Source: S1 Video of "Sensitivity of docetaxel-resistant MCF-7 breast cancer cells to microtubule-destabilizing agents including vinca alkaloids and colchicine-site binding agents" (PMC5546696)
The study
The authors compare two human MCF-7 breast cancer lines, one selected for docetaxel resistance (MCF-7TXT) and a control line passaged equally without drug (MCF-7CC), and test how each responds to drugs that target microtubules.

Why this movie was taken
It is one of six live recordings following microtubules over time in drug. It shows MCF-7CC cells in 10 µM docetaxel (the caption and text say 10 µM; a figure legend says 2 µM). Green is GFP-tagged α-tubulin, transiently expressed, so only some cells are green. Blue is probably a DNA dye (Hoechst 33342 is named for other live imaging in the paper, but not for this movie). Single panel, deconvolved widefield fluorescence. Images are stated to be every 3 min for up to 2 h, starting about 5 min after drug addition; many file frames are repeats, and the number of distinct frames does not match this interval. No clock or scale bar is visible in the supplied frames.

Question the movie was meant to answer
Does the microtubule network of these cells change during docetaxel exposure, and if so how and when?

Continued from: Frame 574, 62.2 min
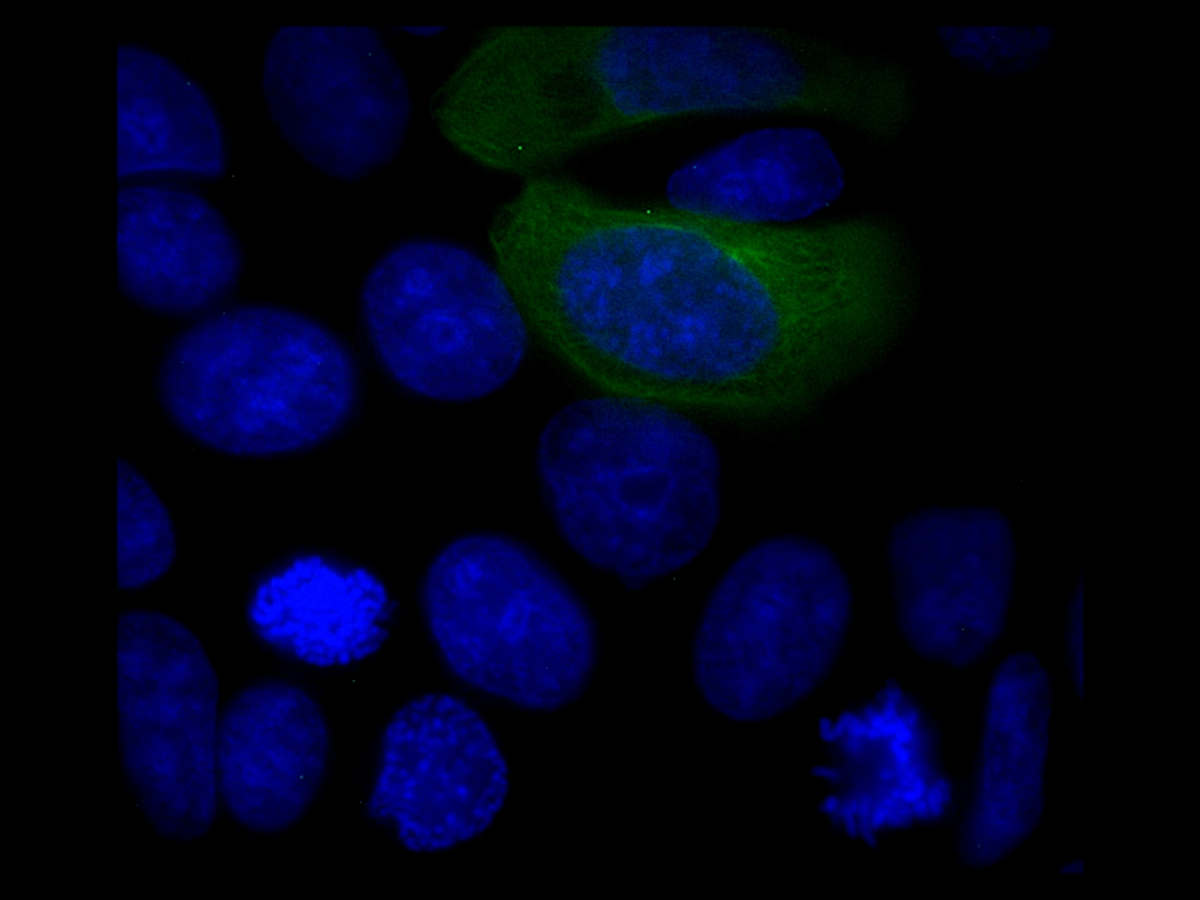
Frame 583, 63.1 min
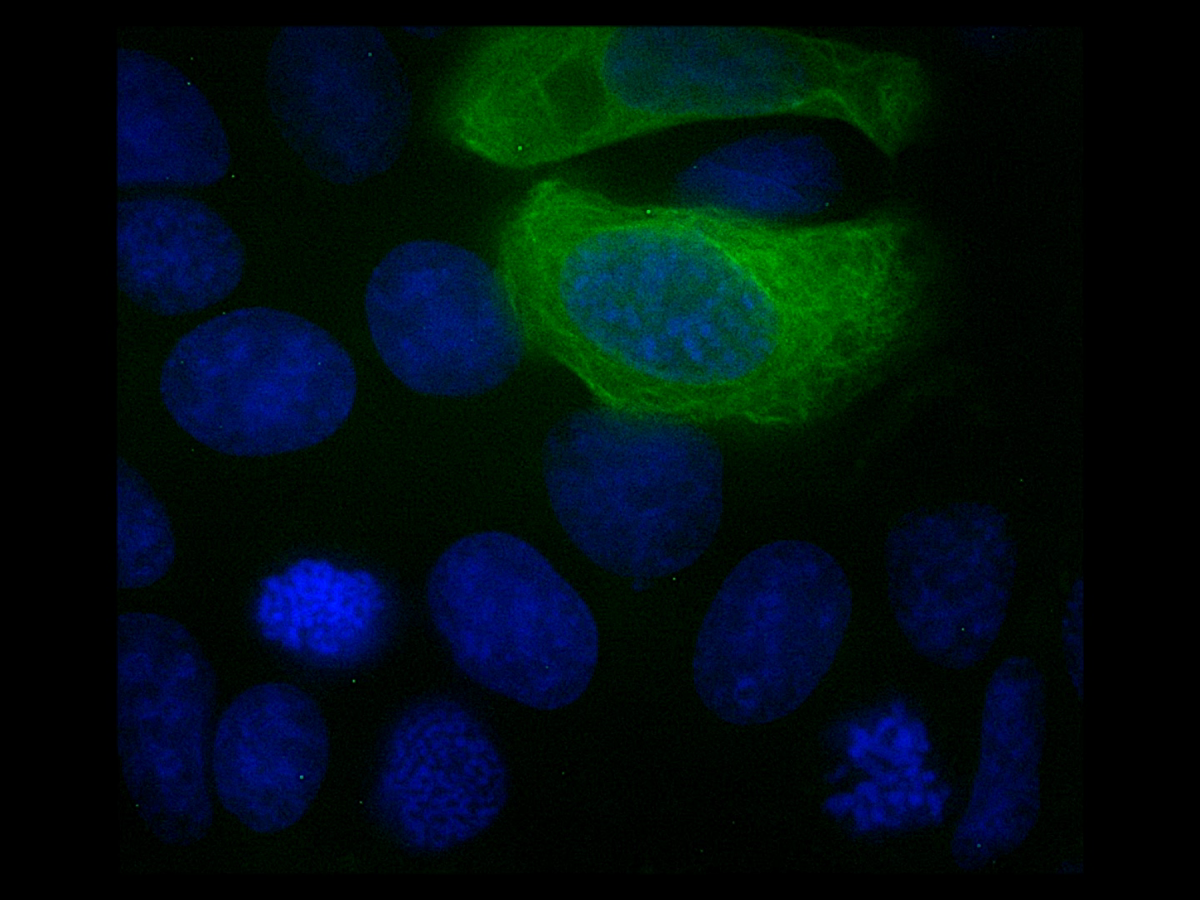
The GFP-α-tubulin cells still hold extensive microtubule networks after about an hour in docetaxel. The abrupt brightening cannot be new polymerisation: nuclear detail changes at the same moment and the background rises, pointing to a lower focal plane and altered exposure or contrast. The lower cell's nucleus now shows nearly the slice seen about 12 min into drug, so the two times can be compared. Against that earlier slice, the cell has lost part of its thin spread footprint and its filaments gather more clearly along the lower margin, while the mesh toward the free edge stays dense and fine, without thick bundles. The gathering at the lower margin is therefore probably real, whereas much of the left-side arc pattern seen in between depended on focus. The upper cell's tapered arm reappears, lined with filaments and nearly as long as early on, so its apparent loss was mostly defocus. Its lobe, by contrast, has clearly withdrawn, and the two cells now look separated at their former contact.

The lower-right mitotic cell's chromosomes now form irregular clumps instead of a crescent, a different slice through a three-dimensional mass, which weakens the one-sided spindle idea. Neither mitotic cell shows a clear plate. The prophase cell's chromatin appears as distinct threads within a rounded outline, supporting condensation without clear envelope breakdown, but not proving progress over this interval.

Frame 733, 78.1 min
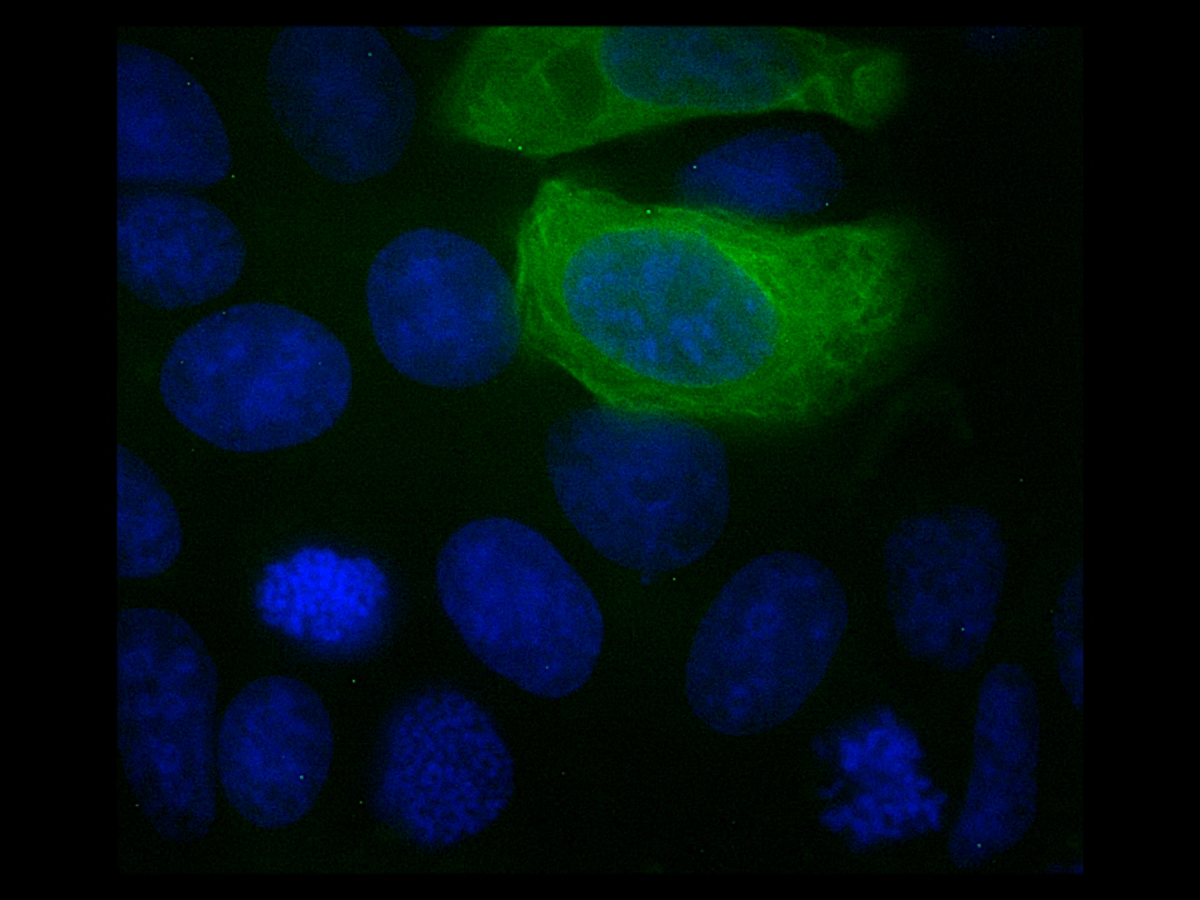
The lower GFP-α-tubulin cell is pulling in its left margin, and its microtubules are packing into closer parallel arcs between that edge and the nucleus. The margin moves stepwise while the nucleus hardly shifts, so this is local retraction rather than drift. Docetaxel-stabilised filaments probably become aligned as actomyosin draws the cortex inward, with lateral association possibly helping. The filaments stay fine, and the mesh toward the free edge looks more diffuse, probably from focus.

The upper cell shortens its tapered arm into a rounder tip with looping filaments, and its lower border moves away from its labelled neighbour. This gradual widening favours real withdrawal over the change of plane I allowed for last time.

Both mitotic cells still lack a plate or separating chromosomes: the compact mass keeps its knobbed rim, and the irregular clump only shifts its projecting arms. The prophase cell keeps its threads within a rounded outline, so it gives no clear sign of prometaphase entry. Sustained failure to align remains consistent with docetaxel damping the spindle.

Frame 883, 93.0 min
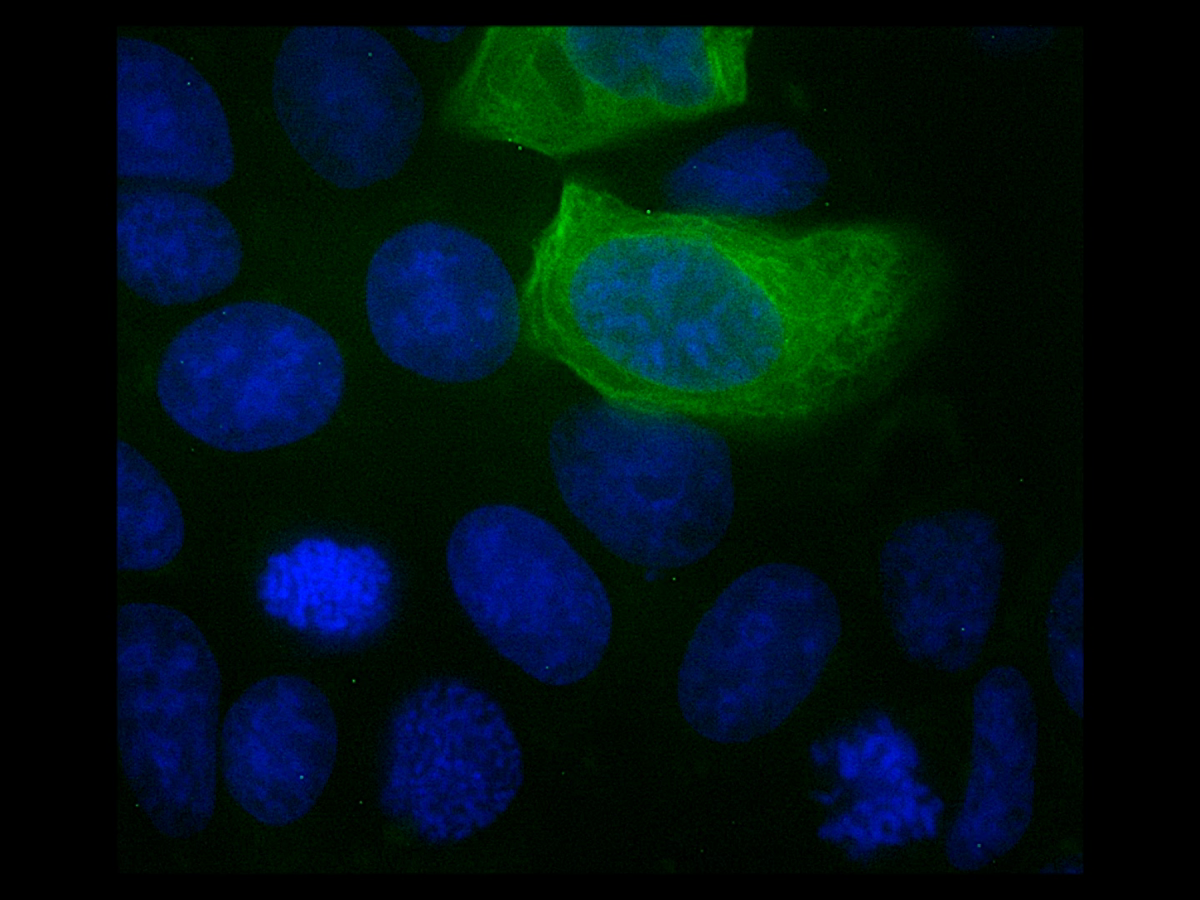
The upper GFP-α-tubulin cell is collapsing its tapered arm back toward its body. The tip rounds, squares off and withdraws over successive exposures, fastest in the first ten minutes or so and slowing at the end, while the opposite margin barely moves and a faint labelled trace, possibly a retraction remnant, stays behind. The rest of the field stays in focus, so this is real one-sided retraction. Microtubules gather along the new edge, where arm and cortex now compact them. The nucleus moves along with this edge, becomes shorter along its length and notched, probably pushed or indented by the contracting cortex and crowded filaments; part of it lies beyond the field. In other cells paclitaxel gathers microtubules around the interphase nucleus and deforms it, though over many hours at nanomolar doses (PMC12863304); actomyosin contraction, phototoxicity or cell stress could contribute here.

The lower cell draws in its left side more slowly and concentrates its microtubules there: the brightest strands along that margin rise from about 1.3 to 1.8 times the cell's typical signal, while the mesh toward the free edge stays unchanged and fine. Its upper left is drawn to a point, where a faint thin strand still bridges to the upper cell, so the corner is probably tethered at their old contact.

Both mitotic cells still form no plate, and the lower-right mass hardly changes. The prophase cell's threads look coarser and more separated but remain within a rounded territory; a slice deeper into the nucleus would look the same, so this doesn't show further condensation or envelope breakdown.

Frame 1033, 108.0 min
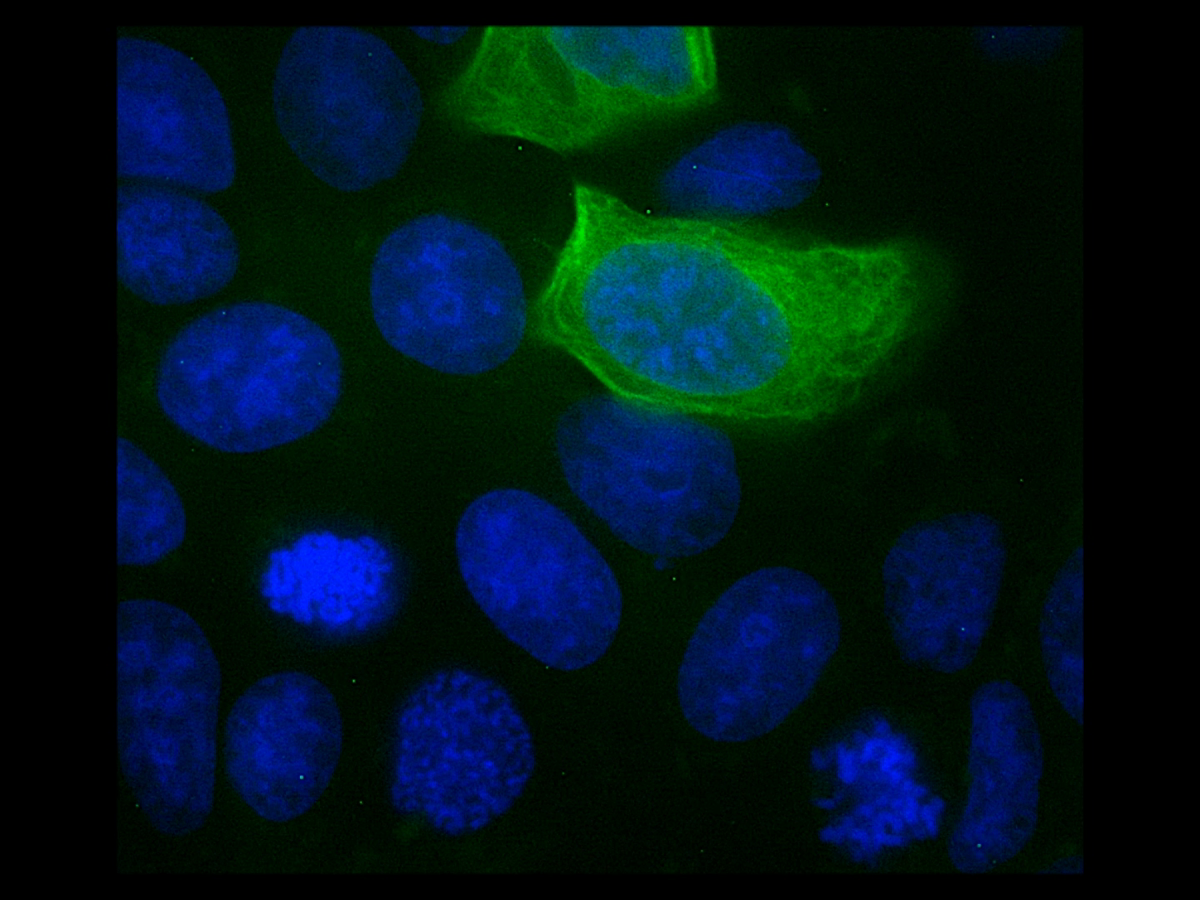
The labelled cells are now packing their microtubules into cable-like strands, the clearest sign of bundling so far. The lower GFP-α-tubulin cell draws in its left margin gradually, and the fine arcs there resolve into a few thicker strands, with the strongest gain now along the lower-left edge. The upper cell continues retracting its former arm side, where its filaments form bright parallel bands beside the nucleus. Docetaxel-stabilised polymers probably associate laterally as the cortex crowds them; compaction alone could also thicken these strands, but the nearly constant view of the neighbouring chromosomes makes a change of focus a poor explanation. The lower cell's mesh toward its free edge remains fine, so the change is local. The upper nucleus's notch has become shallower, suggesting a largely transient indentation, although part of this nucleus lies beyond the field.

Nuclei of several unlabelled cells below and left shift toward the lower labelled cell while others hardly move, perhaps pulled through junctions or following the retreating edge.

Neither mitotic cell forms a plate or separates chromosomes; the lower-right one keeps its chromosomes in almost the same arrangement. The prophase cell's chromatin stays confined. Its more granular look could be a slightly different slice, so mitotic entry remains apparently slow.

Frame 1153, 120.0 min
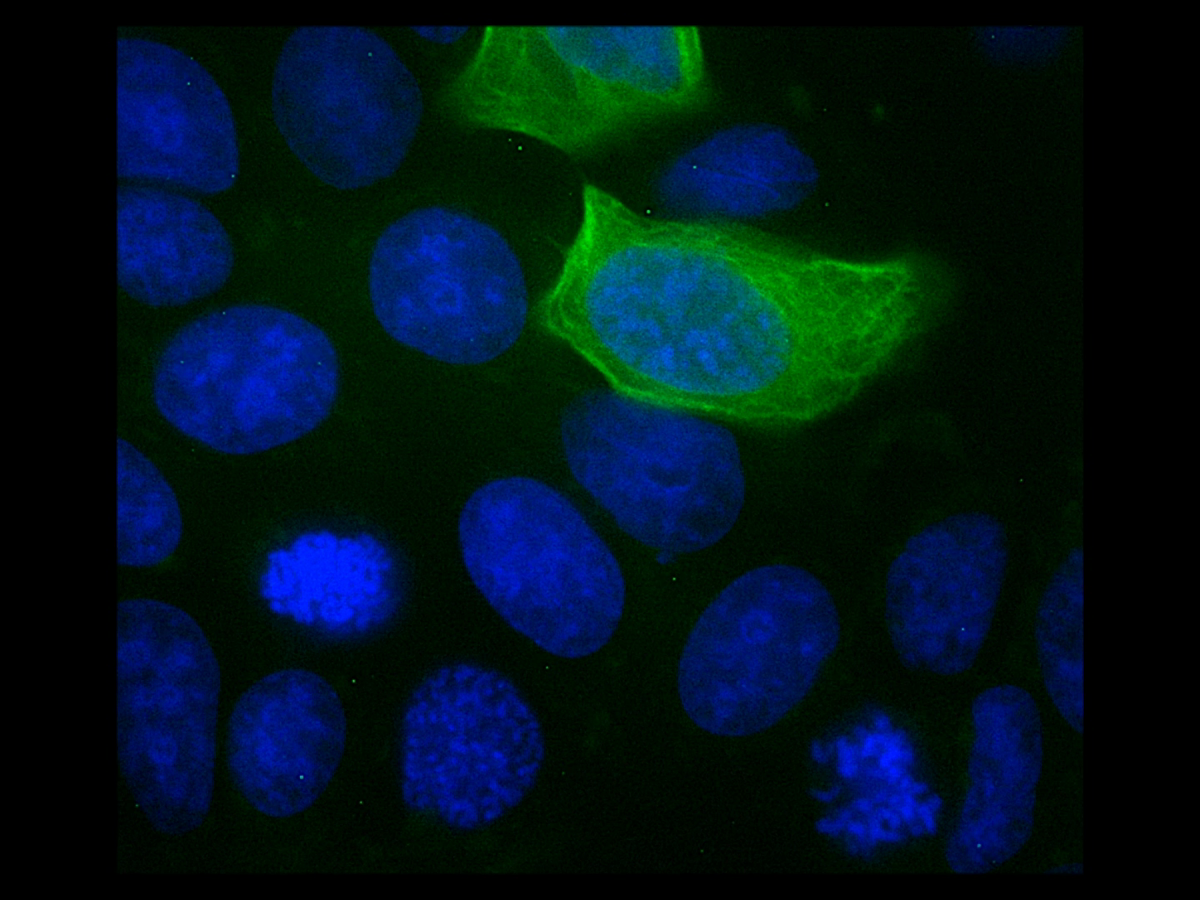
The lower GFP-α-tubulin cell strengthens its marginal cables most along the lower-left edge, where the brightest strands reach about one and a half times the cell's typical signal. Brighter, curving strands also begin to stand out along the upper border and within the mesh near the free edge, but this wider change is slight. The cell loses close to a tenth of its visible area as the left margin inches inward, leaving faint lines outside it that are probably retraction fibres. Strands converge into the pointed corner, still linked to the upper cell by a faint strand. Stabilised polymers probably keep associating laterally as the cortex contracts, and crowding into a smaller area would add to this. The upper cell withdraws slightly further, its nucleus shifting along with its banded edge.

The unlabelled oval nucleus and the prophase nucleus creep steadily toward the lower labelled cell, while the compact mitotic cell stays put. Neither mitotic cell has formed a plate or separated chromosomes by the end. The lower-right one shows almost the same arrangement as about 22 min into drug, so its chromosomes have barely moved in some 95 minutes. The prophase chromatin remains confined.

Overall, the network reorganised gradually without disassembling, most clearly late; without an untreated control, docetaxel remains the likely rather than proven cause.

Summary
In MCF-7CC cells, microtubules normally remodel by tubulin exchange. Docetaxel is known to stabilise the polymer and suppress that exchange.

At 5 min, two GFP-α-tubulin cells held fine, well-spread meshes. Over the first hour the upper cell withdrew its lobe steadily, and the lower cell's filaments came to run in arcs around its nucleus. The focal plane climbed at the same time, so much of that arc pattern was a change of slice. Comparing similar slices at about 12 and 63 min still shows a smaller spread footprint and gathering at the lower margin. From 78 to 93 min the upper cell's arm collapsed and the lower cell's strands brightened along its retracting left margin. By 108–120 min cable-like strands were strongest along its lower-left edge, while the free-edge mesh stayed mostly fine. Neither network disassembled.

Contraction and lateral association of stabilised polymers probably acted together. Two unlabelled mitotic neighbours showed no clear plate or anaphase by 120 min. In one, the chromosomes seen from about 80 min to the end lie almost as they did at 22 min; its "crescent" in between was another slice. This is consistent with a failed spindle holding the checkpoint on, although no spindle was visible. Further condensation could not be judged. A third cell stayed prophase-like.

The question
The movie answers partly. The network does change: a fine spread mesh becomes locally crowded into margin strands, modestly by 63 min and most clearly at 78–120 min, when focus was steadier. There is no visible depolymerisation.

The recording holds about 80 distinct exposures, roughly one a minute in the first hour and one every three minutes afterwards. Neighbouring nuclei creep at similar rates per labelled minute on both sides of the change, which supports the time labels. Focus and brightness jump near 63 min. Only two cells are labelled, and still images of dense filaments do not measure dynamics, so earlier stabilisation could be invisible. Bundling is hard to separate from crowding by retraction. In the companion recordings, a resistant cell in docetaxel and an MCF-7CC cell in colchicine also draw in their margins, so retraction is not specific to docetaxel in sensitive cells. Without pre-drug or untreated frames, docetaxel is a likely cause of the strands, not a demonstrated one.

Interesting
First, the prophase-like cell keeps thread-like or granular, confined chromatin for nearly two hours. It may be delayed before envelope breakdown by microtubule stress or by DNA damage, to which cells just before mitosis are especially sensitive (PMC5007458); moderate confidence in delay, low in cause. Lamin and cyclin B1 reporters, phospho-histone H3, p38 inhibition and unilluminated, dye-free controls could test this.

Second, the labelled cells retract strongly, and the upper nucleus shortens and is notched most clearly near 93 min, while partly outside the field. Retraction is certain; actomyosin as its driver, with stiff microtubules denting the nucleus, is a guess. In other cells paclitaxel gathers microtubules around interphase nuclei and deforms them (PMC12863304). Myosin or ROCK inhibition, a lamin reporter and vehicle-treated cells under the same light would help.

Third, several lower nuclei creep toward the lower labelled cell, and the compact mitotic cell follows to a lesser degree until it stops near the end. The lower-right mitotic cell does not follow. Junctional pulling or collective movement is possible; confidence is high in relative motion, low in mechanism. Membrane labelling, E-cadherin blockade and laser cuts could distinguish them.

